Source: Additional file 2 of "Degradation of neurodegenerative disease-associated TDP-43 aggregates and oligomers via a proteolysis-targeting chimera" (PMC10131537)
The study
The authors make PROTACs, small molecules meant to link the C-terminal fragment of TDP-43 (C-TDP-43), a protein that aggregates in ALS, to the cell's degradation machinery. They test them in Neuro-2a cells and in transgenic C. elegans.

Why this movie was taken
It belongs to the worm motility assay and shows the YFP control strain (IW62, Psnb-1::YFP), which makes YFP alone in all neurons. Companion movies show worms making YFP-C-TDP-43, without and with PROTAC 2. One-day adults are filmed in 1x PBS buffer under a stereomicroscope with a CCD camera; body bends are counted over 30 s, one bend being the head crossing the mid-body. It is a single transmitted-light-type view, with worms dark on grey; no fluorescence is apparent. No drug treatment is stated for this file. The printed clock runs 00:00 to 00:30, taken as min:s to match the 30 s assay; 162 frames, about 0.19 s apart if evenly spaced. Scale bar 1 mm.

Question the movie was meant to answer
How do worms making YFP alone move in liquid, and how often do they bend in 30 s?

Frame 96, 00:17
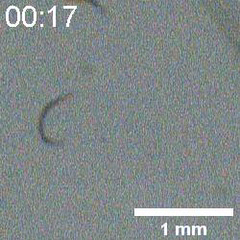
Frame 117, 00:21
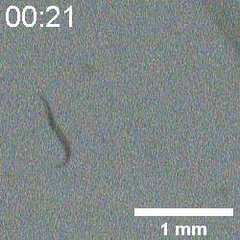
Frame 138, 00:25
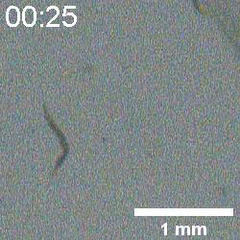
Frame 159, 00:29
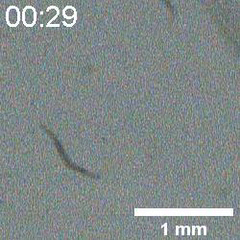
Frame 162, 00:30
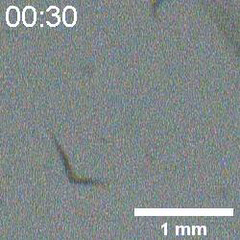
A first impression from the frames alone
The head keeps a near-swimming rhythm while bends stop reaching the rear body. Seen: from about 00:21 to 00:26 the head end flexes about every 0.7 s (near 1.4 per second, against about 1.55 cycles per second while swimming), but the rear half stays almost straight and the worm barely travels. The change is mainly in propagation, not in rhythm. Established: proprioceptive coupling through B-type neurons can carry bends tailward, and work on C. elegans supports separable rhythm generators in head and body. Inference: the head oscillator may keep running while drive or coupling to body motor neurons drops. Here the dissociation arises with no stated treatment or stimulus, within one assay. A bend count can score this state as nearly normal although propulsion has failed. Out-of-plane flexing or contact with the dish floor could mimic part of it.

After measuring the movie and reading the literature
Control worm's head keeps flexing while swimming fades
In one six-second lull in one control worm, swimming nearly stops: the head makes about half-size flexes, all to one side, at roughly the old pace while the rear half loses the rhythm, much like the 'head-casts' already described in slowing worms.

First, what the data cannot show. This is one lull in one worm at about 3.6 pictures per swimming cycle. Followed one by one, 10 of 17 head bends in the lull (or 4 of 17 with a stricter threshold) had a matching bend beyond mid-body, no more or less than chance coincidence gives. So I cannot show that individual bends stop, only that no transmission is detectable. Neurons and side view were not recorded.

What is seen: for about 17 s the control worm sends regular bends from head to tail at about 1.5 cycles per second; 55 or 56 of 57 head bends pass mid-body. At about 00:21-00:27 it falls into a lull. The head's strongest frequency, 1.47 Hz, is near swimming, but one sinusoid explains only 18% of its movement against 60-76% before. It beats shuffled data (p about 0.009, uncorrected); a count of flexes does not. The flexes are about half size and one-sided. The head never crosses the body axis, so the paper's own rule would score no bends, contrary to the reader's warning.

The rear loses its rhythm, and head movement no longer predicts rear movement. Simulated half-size swimming keeps that prediction (0.75-0.79 against -0.10 to -0.15), so small amplitude alone does not explain the loss. But the rear is not straight and still: simulated stiff-rear worms move far less. The weakening also begins earlier: the rear/head ratio declines gradually and prediction already fails in windows from frame 76 on, which include a deep bend. The worm still creeps at a third to a half of its speed. So 'mainly propagation, not rhythm' is too strong: overall drive, regularity and head-to-rear coupling all fall.

Best reading, about 50%: a spontaneous slowing bout with head-casts between two deep bends. Head-casts, head bends ending before mid-body, are one-sided and commoner when crawling worms slow (PMC7014571). Lulls in liquid are known, and one definition disregards head movement (PMC2834598); swim software scores an active head with a still tail as attenuation (PMC4102393). A general fall in drive is the main rival. Uncoupling through B-type neurons is untested.

Neither companion movie is a control. The YFP-C-TDP-43 worm also weakens toward the tail (17 of 43 bends reach it) and the PROTAC 2 worm less so (49 of 56), one animal each. The source paper plots only bending frequency; Fig. S9 could be read only as text. What remains new is small: one possible instance in liquid of a pattern known from crawling.

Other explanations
1. General drop in drive, all segments scaled down (25% as the whole cause). For: half-amplitude synthetic swimming gives similar total movement and at the high threshold a similar per-bend count (7-8/19 against 4/17; at 0.35 amplitude 3/19). Against: it keeps head-to-rear prediction at 0.75-0.79, the lull -0.10 to -0.15; at the low threshold 18/19 against 10/17.
2. Steering or turn preparation (10% on its own; overlaps with head-casts). For: one-sided bias, deep bends before and after. Against: little change of heading until frame 147.
3. Out-of-plane flexing or floor contact (10%). For: length about 10% shorter at frames 128-130 with a blunt head tip. Against: median length 82.1 px against 84-86 in swimming. No side view, so not excluded.
4. Tracking noise or aliasing (5%). Against: static synthetic worms give SD <=0.07. The exact head frequency could still be aliased.
5. A free-running head oscillator uncoupled from B-type neurons: compatible, not testable here.

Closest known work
PMC7014571 (opened): nearest. Same: head bends that stop before mid-body, side-biased, commoner at low speed. Differs: crawling worms, ~1 Hz rather than ~1.4; no swimming in the passages searched. Left as new: at most one instance of a similar pattern in liquid.
PMC2834598 (opened): swimming alternates with quiescence in liquid, scored irrespective of nose/head movement. Differs: minutes-long bouts, no curvature.
PMC7478975 (opened): swimming interrupted on many time scales, including short 'posing'. Differs: motionless bent posture.
PMC4102393 (opened): CeleST attenuation reaches 100% when the head is active but the tail does not move; also scores asymmetry and curling. Differs: a metric, not a described bout.
PMC5780042 (opened): separate head and body rhythm generators, two-frequency undulation. Differs: mostly induced, and the tail keeps oscillating while the head slows, the opposite of this case.

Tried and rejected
Head-reversal counts as proof of a kept rhythm: rejected, inside the shuffled range. 'Rear nearly straight': rejected against stiff-rear synthetic worms. Per-bend tracing as proof that bends stop: inconclusive, at chance level. 'A bend count would score the lull near normal': rejected for the paper's head-crossing rule, 0 crossings; wrMTrck's own output not reproduced. Purely uniform scaling: disfavoured, not excluded, by lost head-to-rear prediction. 'The loss is unique to the lull': rejected, prediction already fails in windows from frame 76. A check was a failed script.

